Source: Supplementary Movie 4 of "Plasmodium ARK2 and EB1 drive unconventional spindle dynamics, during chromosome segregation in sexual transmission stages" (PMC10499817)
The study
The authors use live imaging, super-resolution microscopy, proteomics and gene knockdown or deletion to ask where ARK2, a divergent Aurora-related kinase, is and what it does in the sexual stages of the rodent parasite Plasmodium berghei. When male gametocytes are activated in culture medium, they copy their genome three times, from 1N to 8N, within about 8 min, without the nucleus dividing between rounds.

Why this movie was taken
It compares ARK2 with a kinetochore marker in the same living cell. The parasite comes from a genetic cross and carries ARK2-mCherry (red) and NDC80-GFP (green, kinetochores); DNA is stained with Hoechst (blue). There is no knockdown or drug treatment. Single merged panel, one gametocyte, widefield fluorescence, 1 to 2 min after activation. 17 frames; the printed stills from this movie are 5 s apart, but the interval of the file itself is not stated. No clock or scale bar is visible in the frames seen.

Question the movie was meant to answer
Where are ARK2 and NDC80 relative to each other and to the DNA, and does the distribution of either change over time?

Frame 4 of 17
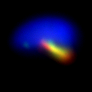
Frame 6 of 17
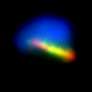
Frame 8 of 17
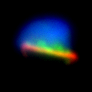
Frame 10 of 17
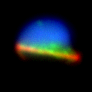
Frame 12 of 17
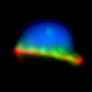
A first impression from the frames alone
ARK2 hook and tail project from the spindle ends, both turned away from the DNA. Frames: a dim ARK2 smear lies beside the advancing end in frames 4-5, sharpens into a hook by frame 8, travels with that end and persists. The opposite end shows a shorter spur in several frames, clearly in 16-17. Both turn to the same side, away from the DNA. Established: each bipartite MTOC has a cytoplasmic side carrying basal bodies and growing axonemes. Inference: ARK2 may mark microtubules curving along the envelope, or a structure on the outer MTOC side, which would place a spindle kinase at the link between spindle and axoneme. Some frames also show NDC80-channel signal in the hook or spur, which could be haze or bleed-through.

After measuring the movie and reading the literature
Side branch of ARK2 at one spindle end
In one living malaria male cell, a faint curved branch of the kinase ARK2 leaves one end of the growing spindle away from the DNA and travels with it, but nothing here shows whether it lies inside or outside the nucleus.

The test that would decide the matter cannot be run: nothing in this cell marks the nuclear envelope, tubulin or basal bodies. As the first spindle of a Plasmodium male gametocyte elongates, its poles sit in an intact envelope with basal bodies and young axonemes on the other side, so a spindle kinase crossing that boundary would matter. The first reader saw ARK2 hooks at both ends, turned away from the DNA.

One hook is real: one pole, one cell, one movie. At the advancing left end a curved red streak leaves the pole away from the DNA. A ring profile separates it from the shaft in 12 of 12 frames from 6 to 17, while the pole moves about 17 pixels across. In frames 4-5 it is not separate. At the right end the ring test finds nothing in 14 frames; a bump is visible by eye, and a strip test gives more red away from the DNA in 10 of 12 frames, reversing in frames 11-12. Bend and haze confound that test, and on the left its margin is tiny in four early frames. Per-frame rescaling and clipping mean that sharpening and intensity changes cannot be trusted. Red where displayed green is zero (frames 7, 9, 15) shows the hook is not simply NDC80-GFP leaking into red.

It does not repeat: 0 of 3 other ARK2 movies, with one trivial peak in 30 pole-frames, and not in EB1 Movie 10. Those cells may be turned differently, so this is weak evidence of absence, but it counts against a general feature. In Movie 6 kinesin-8B foci flank the ARK2 ends without an ARK2 hook.

The paper prints the hook in Fig. 2D without comment. It describes ARK2 on spindle and not cytoplasmic microtubules. Yet one of three STED cells in Supplementary Fig. 5A has a small crosswise ARK2 bar beyond each pole; this could be similar pole material or antibody background.

The likeliest explanation, about 60% and inferred, is ARK2 on spindle or nuclear-pole material curving along the inner envelope. P. yoelii hemispindles form an umbrella-like array inside the envelope, and envelope loops extend beyond the DNA stain, so facing away from DNA does not mean outside the nucleus. A cytoplasmic MTOC or axoneme pool, about 12%, is the one reading that would be new. The deciding test is ARK2 with an envelope marker and SAS4 in expansion microscopy at 1-2 min, scoring both poles. Overall: a real, small, one-ended, single-cell feature, probably ordinary spindle-pole ARK2.

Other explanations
1. ARK2 on the outer MTOC side or a young axoneme (about 12%). For: shape, side and length resemble the short tubulin arms at poles in expansion images; kinesin-8B foci flank spindle ends in Movie 6; one STED cell of three in Supp. Fig. 5A has a small crosswise ARK2 bar beyond each pole. Against: the paper reports ARK2 on spindle and not cytoplasmic microtubules, and no overlap with kinesin-8B; Movie 6 ARK2-GFP has no hook although kinesin-8B arms are present.
2. Out-of-focus second bundle or side material projected into the plane (about 18%). For: widefield, no z information, one cell. Against: a definite streak in 12 frames.
3. Early next spindle or pole splitting (about 5%). For: a crosswise ARK2 bar grows from a pole in Movie 6 frames 11-13. Against: here it is present during first-spindle elongation and does not clearly grow.
4. Optical, bleed-through, movement or scaling artefact (about 5%). Against: coma would throw tails one way, whereas the left streak points down-right and the right bump down-left; no hook on the compact spot of frames 1-3; green can be zero at the hook. Scaling changes visibility, not place. Single-tag controls under identical settings could not be run.

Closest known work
Nearest: PMC10499817 (opened), the source: ARK2 on spindle and poles, not axonemes; same cell printed. Left as new: only the description of a side branch at one pole of that cell. PMC10199041 (passages opened): P. yoelii EB1, umbrella-like hemispindle inside the envelope beside basal bodies; different protein, no live hook in passages read. PMC12092005 (passages opened): SUN1 loops and folds of the envelope around poles, with an ARK2-mCherry cross whose figure I could not see; no ARK2 hook in passages read. PMC8789139 (passages opened): bipartite MTOC linking basal and intranuclear bodies; no ARK2 in passages read. PMC11423587 (passages opened): PfARK2 adjacent to centrin-marked outer plaque in schizonts; different stage and species. PMC12486103, PMC13439184 (abstracts only): ARK1, a different kinase.

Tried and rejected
Strip comparison: supports an excess away from DNA (22 of 24 pole-frames here, 1 of 22 elsewhere) but confounded by bend and haze, and reverses on the right in frames 11-12; not relied on alone. Ring-peak test used instead: left 12 of 12, right 0 of 14, controls 1 of 30. Intensity over time rejected (per-frame scaling). Green-to-red bleed-through and a fixed-direction optical tail rejected for the hook. Onset at frame 4 not supported. Not run: envelope, tubulin or basal-body co-marking, single-tag controls, focus series, viewing of Movie 2.

